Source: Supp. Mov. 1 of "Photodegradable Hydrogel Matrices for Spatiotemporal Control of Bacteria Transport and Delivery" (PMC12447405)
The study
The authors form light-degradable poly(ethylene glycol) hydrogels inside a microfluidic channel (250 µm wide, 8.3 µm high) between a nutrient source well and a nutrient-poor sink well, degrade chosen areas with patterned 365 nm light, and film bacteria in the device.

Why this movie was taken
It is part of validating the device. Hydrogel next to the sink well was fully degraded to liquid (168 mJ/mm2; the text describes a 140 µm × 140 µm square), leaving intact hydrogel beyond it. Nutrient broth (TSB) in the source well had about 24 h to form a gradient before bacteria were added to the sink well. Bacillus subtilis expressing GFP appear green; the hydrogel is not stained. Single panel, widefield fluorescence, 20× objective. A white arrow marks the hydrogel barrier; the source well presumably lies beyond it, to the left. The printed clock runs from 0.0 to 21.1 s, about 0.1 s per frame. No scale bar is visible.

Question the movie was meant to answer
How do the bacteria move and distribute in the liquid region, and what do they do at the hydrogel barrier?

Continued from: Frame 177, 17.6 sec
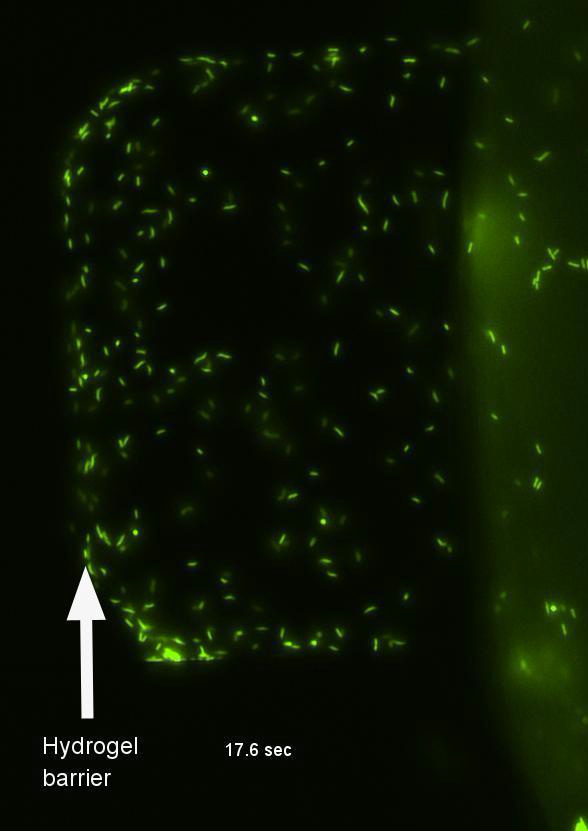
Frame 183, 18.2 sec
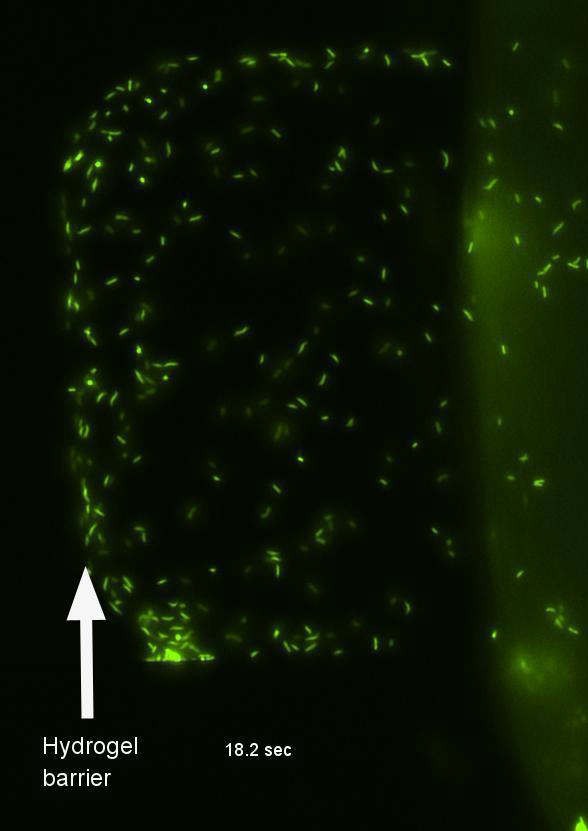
Sliding along the gel is again carrying *B. subtilis* into the corner beside the adherent clump, where arrivals outpace departures for a moment. A small group of rods near the arrow tip leaves the gel face and moves about five body lengths round the slanting corner by 18.2 s. Ahead of it, the earlier slanting file collapses into a dense fan of rods at many angles around the clump's fixed core. Mixed angles suggest swimmers jammed against one another rather than newly adhered, though a few may stick.

At the opposite corner, the file loosens from about 17.8 s into a scattered band, while its lateral border stays lined out toward the sink.

In the interior, one rod travels gelward and another drifts slightly sinkward, each about three body lengths, but they are not equally typical: 34 of 39 fast runs point gelward. A third slows as it shrinks to a round spot, probably tipping end-on. The dim cell still barely moves, supporting weak attachment. None is seen entering the gel.

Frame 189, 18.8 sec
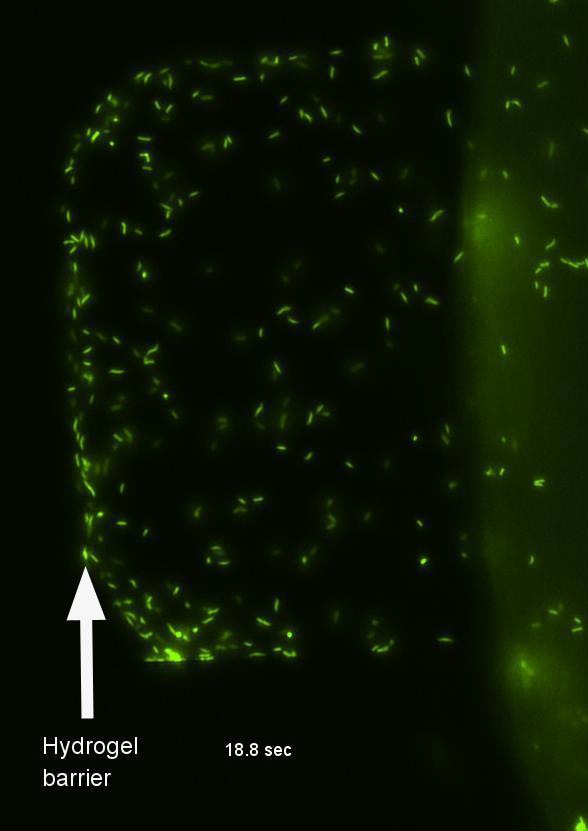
The jam of *B. subtilis* beside the adherent clump breaks up within about half a second, leaving the clump's fixed core. The dense fan begins to open by about 18.5 s, and by 18.7 to 18.8 s its rods are spread along the slanting corner toward the arrow tip, into the nearby liquid, and sinkward along the lateral border. That rapid release confirms most were swimmers blocking one another, not newly adhered cells. Rods also line the gel face more densely beyond the arrow tip from about 18.5 s, though whether the corner supplied them is unresolved. At the opposite corner, the scattered band narrows into a thin file following the curve.

In the interior, two rods converge from opposite sides, one moving sinkward about three body lengths and the other gelward about two. The sinkward one is in the minority, since 27 of 39 fast runs point gelward. Near the gel, one of two adjacent rods creeps gelward while its neighbour hardly moves, separating them. The dim cell stays in place. None is seen entering the gel.

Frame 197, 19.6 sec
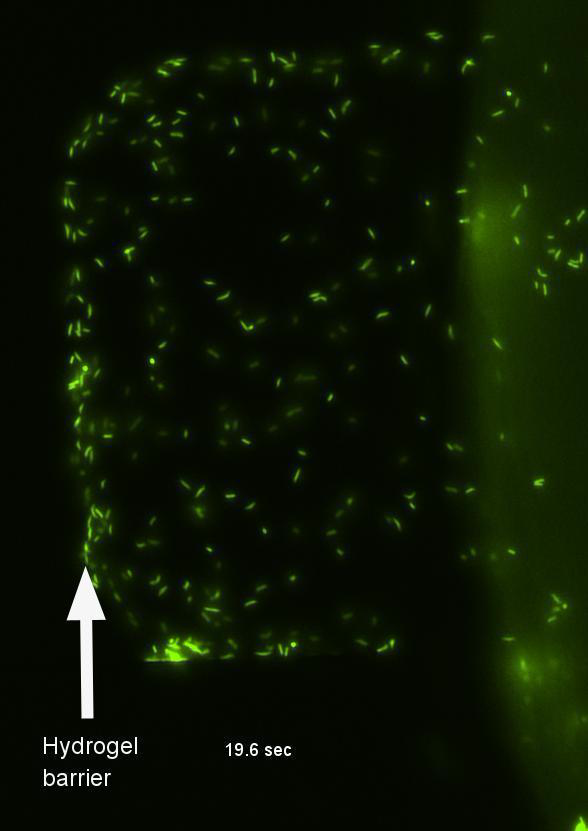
The crowd of *B. subtilis* released from the jam beside the adherent clump splits, and part of it slides onto the gel face. By 19.1 to 19.2 s a gap opens partway along the slanting corner. Rods on the gel side gather at the arrow tip by 19.3 s and lie a few body lengths beyond it by 19.6 s, leaving the corner nearly empty. The rest re-bunch around the clump's fixed core, while another compact group forms farther along the gel face by 19.5 s. Short-lived crowding again fits swimmers guided and obstructed by walls and one another better than settlement on the nutrient side.

The two interior rods I described as converging pass each other and separate, one continuing gelward about two to three body lengths and the other moving obliquely sinkward about three to four. Their encounter thus leads to no lasting cell-cell adhesion. Among all fast interior swimmers, 26 of 36 runs point gelward. The dim cell stays put. None is seen entering the gel.

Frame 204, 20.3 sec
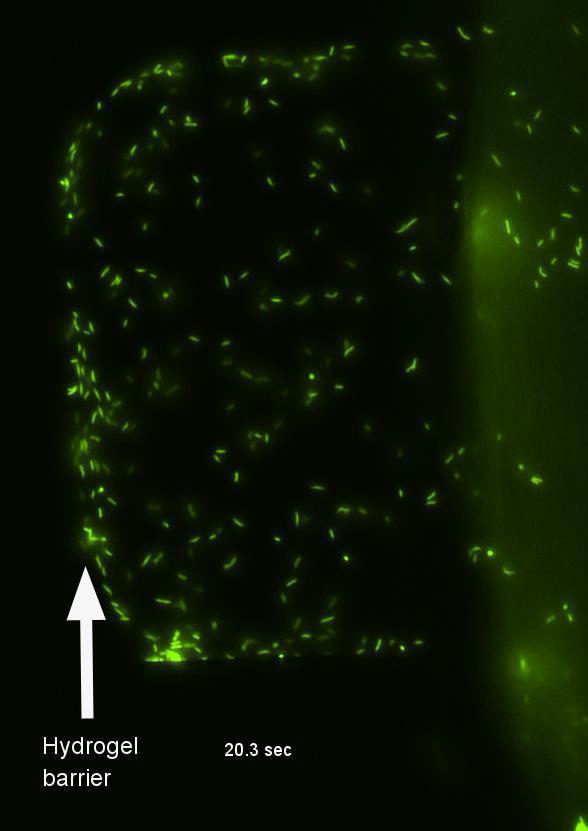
Swimming *B. subtilis* again round the gel corner from the adherent clump toward the nutrient-facing surface. Rods bunched beside the clump stretch into a slanting file by 20.0 to 20.1 s, and its leading cells reach the arrow tip by 20.3 s, as expected of sliding along a concave wall. Ahead of them, a fan of rods at the tip tightens by 20.2 s and then loosens. Farther along the gel face a sparse stretch opens as cells gather on either side, so even this surface holds no even, growing layer. The opposite corner's file is nearly continuous at 20.0 s and broken by gaps by 20.3 s.

In the interior, one rod runs gelward along its axis for about three body lengths, another crosses the gradient for a similar distance, and a third drifts sinkward. Gelward headings still dominate, in 22 of 32 fast runs. A rod that barely shifts becomes a round spot from 20.0 s, probably a weakly attached cell tipping end-on. None is seen entering the gel.

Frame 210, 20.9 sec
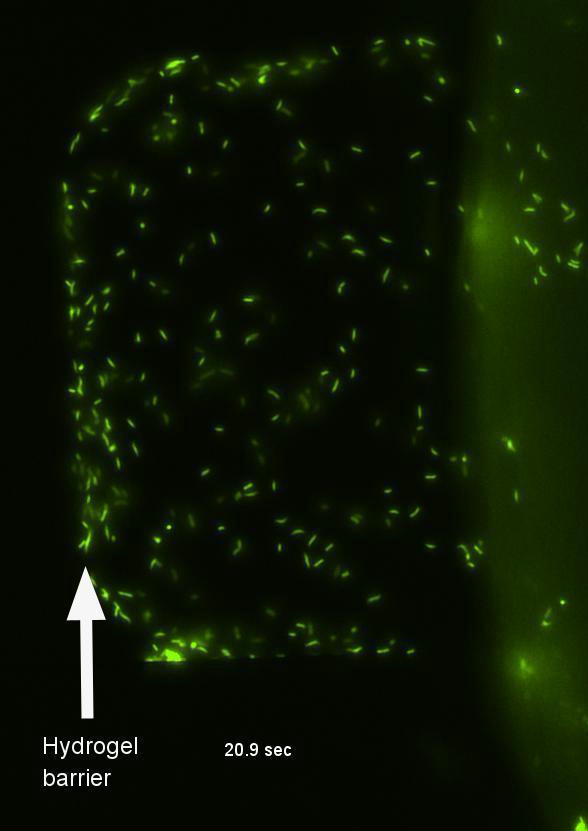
Wall-guided swimming carries *B. subtilis* both away from and along the gel. At the corner furthest from the clump, rods bunched on the gel face thin into a nearly continuous file by 20.6 to 20.7 s. By 20.9 s it is denser on the lateral border side, with a gap behind it; moving cells on the curve go almost entirely away from the presumed source. The sparse stretch of gel face fills, while the fan at the arrow tip disperses and rods gather again on the slanting corner beside the clump, whose core stays fixed.

In the interior, one rod runs gelward for about five body lengths and another sinkward for about four, both steadily along their axes. Gelward runs remain the commoner kind, 30 of 42. A third rod shifts about one length while changing outline, probably a weakly attached cell.

No cell is seen passing through the gel, as throughout. Barrier exclusion is well supported, and wall trapping explains the crowding at the edges. The persistent gelward bias in the open liquid needs a further cause, either chemotaxis or net entry from the sink well.

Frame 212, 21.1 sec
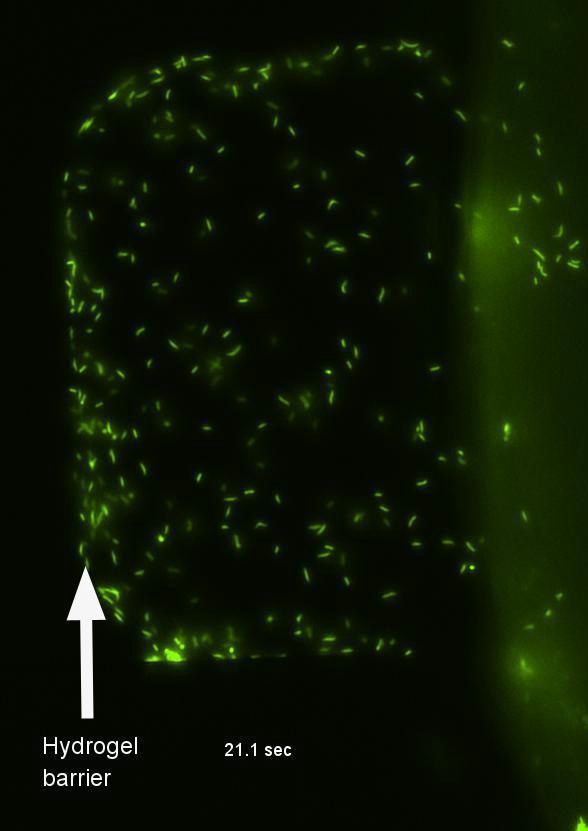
The *B. subtilis* file at the corner furthest from the clump keeps sliding away from the gel face. Its trailing end advances about two body lengths round the curve in 0.2 s, leaving the gap behind it wider, while the bunched rods ahead spread toward the lateral border. This steady movement strengthens my reading that cells were leaving the nutrient-facing side along the wall.

Near the arrow tip, rods on the slanting corner instead tighten into a compact group, probably obstructing one another briefly, while the crowd around the clump's fixed core thins. In the interior, one of two adjacent rods appears to move gelward about a body length as its neighbour barely shifts, so uneven motility persists.

None is seen passing into the gel. Over the whole 21 s, exclusion and wall-guided traffic are clear, and so is a net gelward drift: about 180 tracked crossings of the mid-region go gelward against about 95 sinkward. A no-gradient control would be needed to tell chemotaxis from swimmers simply filling the region from the sink well.

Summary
*Bacillus subtilis* swims by rotating flagella, while the intact PEG gel confines the cells to liquid and should still let small nutrients diffuse through. Cells already occupied the degraded region at 0.0 s. Most changed place within tenths of a second, and one covered about ten body lengths between 2.3 and 3.6 s. In the open liquid roughly seven in ten fast runs pointed gelward throughout. At the gel face and lateral borders rods turned parallel, slid past one another in both directions, jammed in corners and escaped. Gel-face traffic ran about two to one toward the corner furthest from the clump, strongest from 7.3 to 10.0 s. Cells bunched on the gel face at 15.2 s and dispersed afterwards; a fan jammed beside the clump at 18.2 s opened by 18.8 s. A slower minority wobbled, tipped end-on or stayed put, and the clump's core remained fixed. Crowding thus reflected capture and release more than settlement. One rod stayed lodged head-on in the gel surface without advancing, and no cell was seen passing into the gel.

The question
The movie answers this partly. Cells swim fast throughout the liquid and the barrier holds for 21 s, with no cell more than about a body length beyond its face. At the barrier cells align, slide, bunch and leave. The gel face holds about three times as many cells per area as the interior, but so do the lateral borders, so edge crowding is wall trapping rather than a response to the nutrient side. The interior is different: about 180 tracked crossings of the mid-region went gelward against about 95 sinkward, while slow cells showed no matching drift, which argues against flow. Whether nutrients cause this is unresolved. Cells were also entering from the sink well, the gradient is not visible, and there is no gradient-free control.

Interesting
First, the gelward bias. Gelward runs were faster (about 6 body lengths per second against 4.5), and the number of cells detected in the region rose from about 143 to 188, too soon for growth. The bias was strongest nearest the sink and nearly gone close to the gel, as expected of swimmers filling the region from the sink, though chemotaxis could add to it. I am confident of the bias, not its cause. Tracking with and without TSB and in a chemotaxis mutant would test it.

Second, swimmers also followed a sharp edge on the sink side and never crossed it, so part of the opening appears blocked, and many gelward runs started along that edge. Residual gel or a bubble could do this; I can only guess which. Transmitted-light images or a stained gel would show it, and would tell how far the shape of the opening sets swimming direction.

Third, the sink-well cluster was loose at 5 to 7 s, packed side by side by 10.0 s and splayed again by 17.0 s. Its cells therefore bind weakly and reversibly. I am fairly sure of the cycle, not of its cause. Flagellar staining and tracer beads would separate regained motility from fluid forces.

